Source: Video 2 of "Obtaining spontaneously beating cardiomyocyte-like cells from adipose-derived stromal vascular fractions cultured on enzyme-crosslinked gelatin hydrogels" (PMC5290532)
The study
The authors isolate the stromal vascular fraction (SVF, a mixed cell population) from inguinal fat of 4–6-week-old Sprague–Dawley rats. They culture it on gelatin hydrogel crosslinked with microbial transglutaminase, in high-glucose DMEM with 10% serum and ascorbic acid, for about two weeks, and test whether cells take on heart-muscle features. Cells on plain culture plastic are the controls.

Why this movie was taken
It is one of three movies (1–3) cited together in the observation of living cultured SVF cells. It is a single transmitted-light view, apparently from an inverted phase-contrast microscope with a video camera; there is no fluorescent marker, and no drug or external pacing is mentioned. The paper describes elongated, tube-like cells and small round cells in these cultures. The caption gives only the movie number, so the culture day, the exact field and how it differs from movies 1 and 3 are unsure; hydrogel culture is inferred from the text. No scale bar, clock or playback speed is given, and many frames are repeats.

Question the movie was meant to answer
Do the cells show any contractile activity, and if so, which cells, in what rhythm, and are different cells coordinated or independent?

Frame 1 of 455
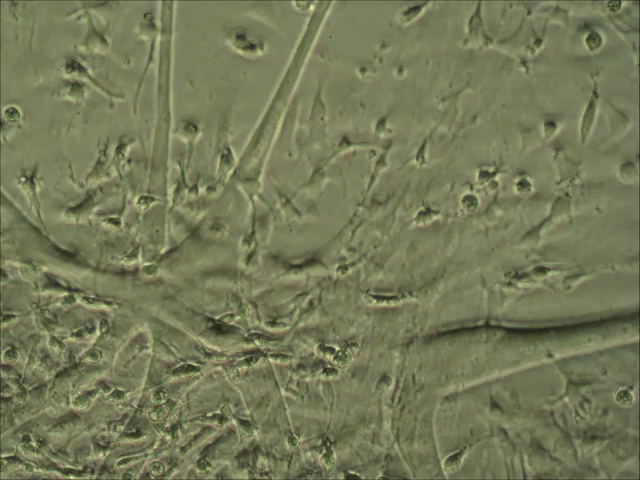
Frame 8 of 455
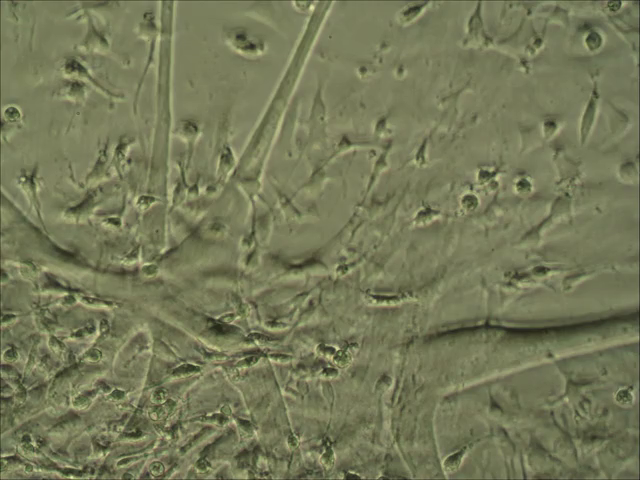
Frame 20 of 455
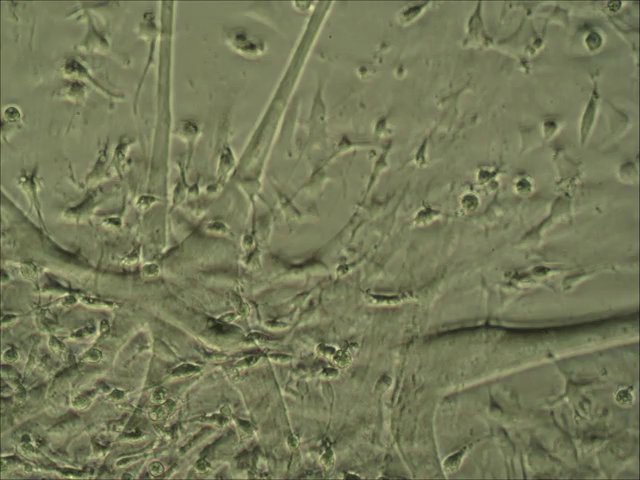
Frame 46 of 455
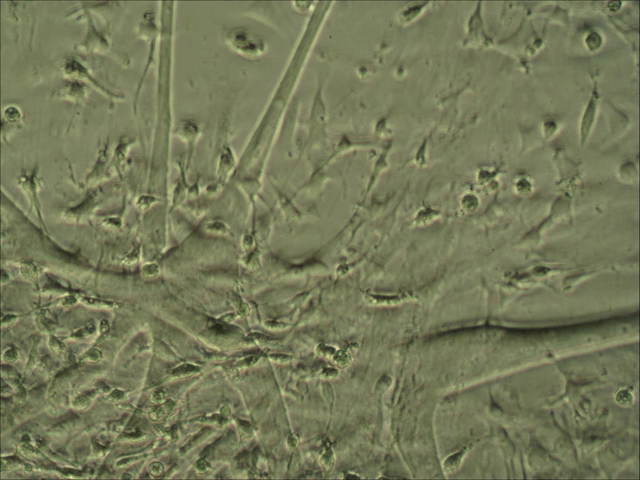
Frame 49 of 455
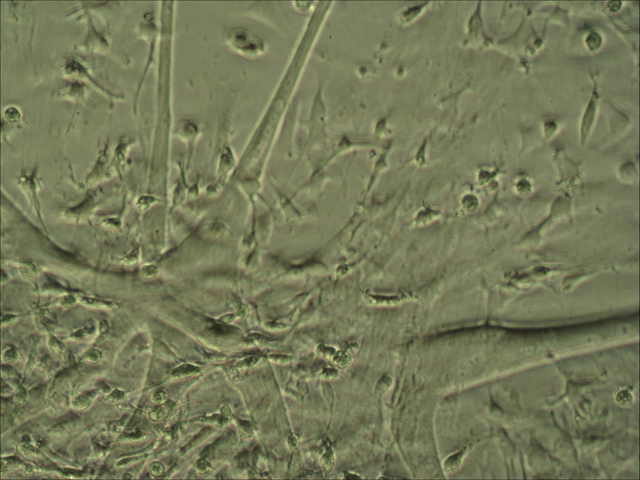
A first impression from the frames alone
A local patch of the culture moves out and back repeatedly without pacing. The spindle cell becomes newly crisp at about 20, 82, 145, 207, 284, 370 and 433 and is blurred between these times. Its neighbours soften and return with it, close to the same positions. Cells on the far side keep their focus, which argues against refocusing of the microscope. Crawling or drift would not reverse so faithfully. The most likely cause is a spontaneously contracting muscle-like cell pulling an elastic support. Skeletal-type myotubes, cardiac-like cells and smooth-muscle or pericyte-derived cells remain possible, and motion alone cannot tell them apart.

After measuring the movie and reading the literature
Beating muscle-like cells tug their neighbours
In a culture grown from rat fat, one patch of cells comes into focus and shifts sideways seven times while distant cells stay almost still, most likely because muscle-like cells beating on their own tug on their surroundings, which is the behaviour the paper set out to report.

What could not be tested comes first. No blocker, fixed dish, calcium signal or stain exists for this field, and no plastic control movie is supplied. The cause and the cell type are therefore inferred.

The reader's observation holds. Although the file has only about 31 distinct images, so that everything moves in steps, the spindle cell sharpens at all 7 listed times, 20, 82, 145, 207, 284, 370 and 433, and blurs between them. Intervals average 69 file frames and vary by 15%. The playback rate is unknown.

The motion is local. Four of four distant boxes keep their focus. Beat-linked sideways motion shrinks from 0.54 pixel at the patch to about 0.02 pixel at the far right, and 17 of 192 tiles move more than five times the median. A slight far movement remains, as a pull that fades through soft material would give. One-way drift is under 0.7 pixel. Not all neighbours behave alike: one round cell follows weakly and the lower crowd is sharpest when the spindle is blurred. Tilting or opposite vertical motion may explain this, but it was not tested.

The oblique tube and lower stroma form a second component. I first thought the tube led. A repeat check showed that the order reverses with the choice of sign, tube first at 8 of 13 transitions with 5 ties, or spindle first at 13 of 13, and that an independent rhythm of similar period does nearly as well (p=0.07). Tube shortening was not demonstrated either. So a driver cannot be named, and whether one or two cells beat is open.

Both sister movies show the same reversible motion on tubes, and native heart cells give 22 regular beats. There the tile threshold itself was not passed, since much more of that field moves. Spontaneous contraction is the best explanation, at about 0.93.

This is the source paper's headline: Movies 1-3 are cited for beating that is first independent, then concurrent. Its seven figures add stains, transcripts, calcium and drug responses, and its Discussion leaves smooth and skeletal muscle open. Rat fat cells beating separately, then as a network, were reported earlier (PMC4270751), and mouse fat yields cells of mixed cardiac and skeletal type (PMC4206990). Only the measured reach of the pull is extra, in one field. I score it low.

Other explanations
1. Refocus or vibration (<0.02): 4 of 4 far boxes keep focus; for it, faint 0.02-0.04 px far motion exists, but it decays with distance. 2. Repeated frames or codec (<0.03 as the cause): they make motion stepped, but cannot make it local and reversible. 3. Drift or crawling (<0.01): drift is one-way and under 0.7 px. 4. Spindle cell is itself the contractile cell (about 0.25): it is the largest mover; against, adjoining stroma moves too. 5. One driver versus two separate beaters with similar periods: undecided. Two components exist; an independent oscillator with jittered period gives as strong a phase order with p=0.07. 6. Identity of the contracting cell, a separate question: cardiac-like about 0.5, skeletal-type about 0.4, smooth-muscle or pericyte about 0.1; judgement from the paper's stains and from PMC4206990, not from pixels.

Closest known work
PMC5290532 (opened): same movie and same claim; it does not measure motion. Nearest other: PMC4270751 (opened in passages): rat adipose-derived cells beat separately from day 9, then synchronously in a myotube network at 18-24 days; MyoD and alpha-SMA negative; different medium, no gel. PMC7810870 (opened in passages): mouse inguinal fat, beating tubes, synchronous calcium, mixed cardiac/skeletal transcriptome. PMC4206990 (opened in passages): mouse fat; thick tubes beat partly in synchrony and stop without external calcium; thin tubes carry troponin T and myogenin. PMC7825108 (not opened, listing only): gelatin-transglutaminase gel for skeletal muscle. Left as new: only the measurement of how far the pull reaches in this one field.

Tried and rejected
Tube leads the patch: rejected. With one sign of tube motion the tube is first at 8, tied at 5 and later at 0 of 13 transitions; with the other sign the spindle patch is first at 13 of 13; best lags are 14 frames tube-first (r=0.62) or 24 frames spindle-first (r=0.68). Fixed phase order: rotation was one-way in 28 of 30 steps and beat a shuffle null, but that null ignores rhythm; against a jittered oscillator p=0.07. Tube shortening: motion along its axis in four segments is 0.04-0.18 px with no consistent sign, so shortening was not shown. Refocus and drift: rejected. ICA did not separate sources cleanly. The first cross-correlation hit its window edge; redone in a check. A check failed and was replaced by a check. S1, S3 and S5 onsets are too coarse for rates. A search on focus change and gel coupling found nothing closer.

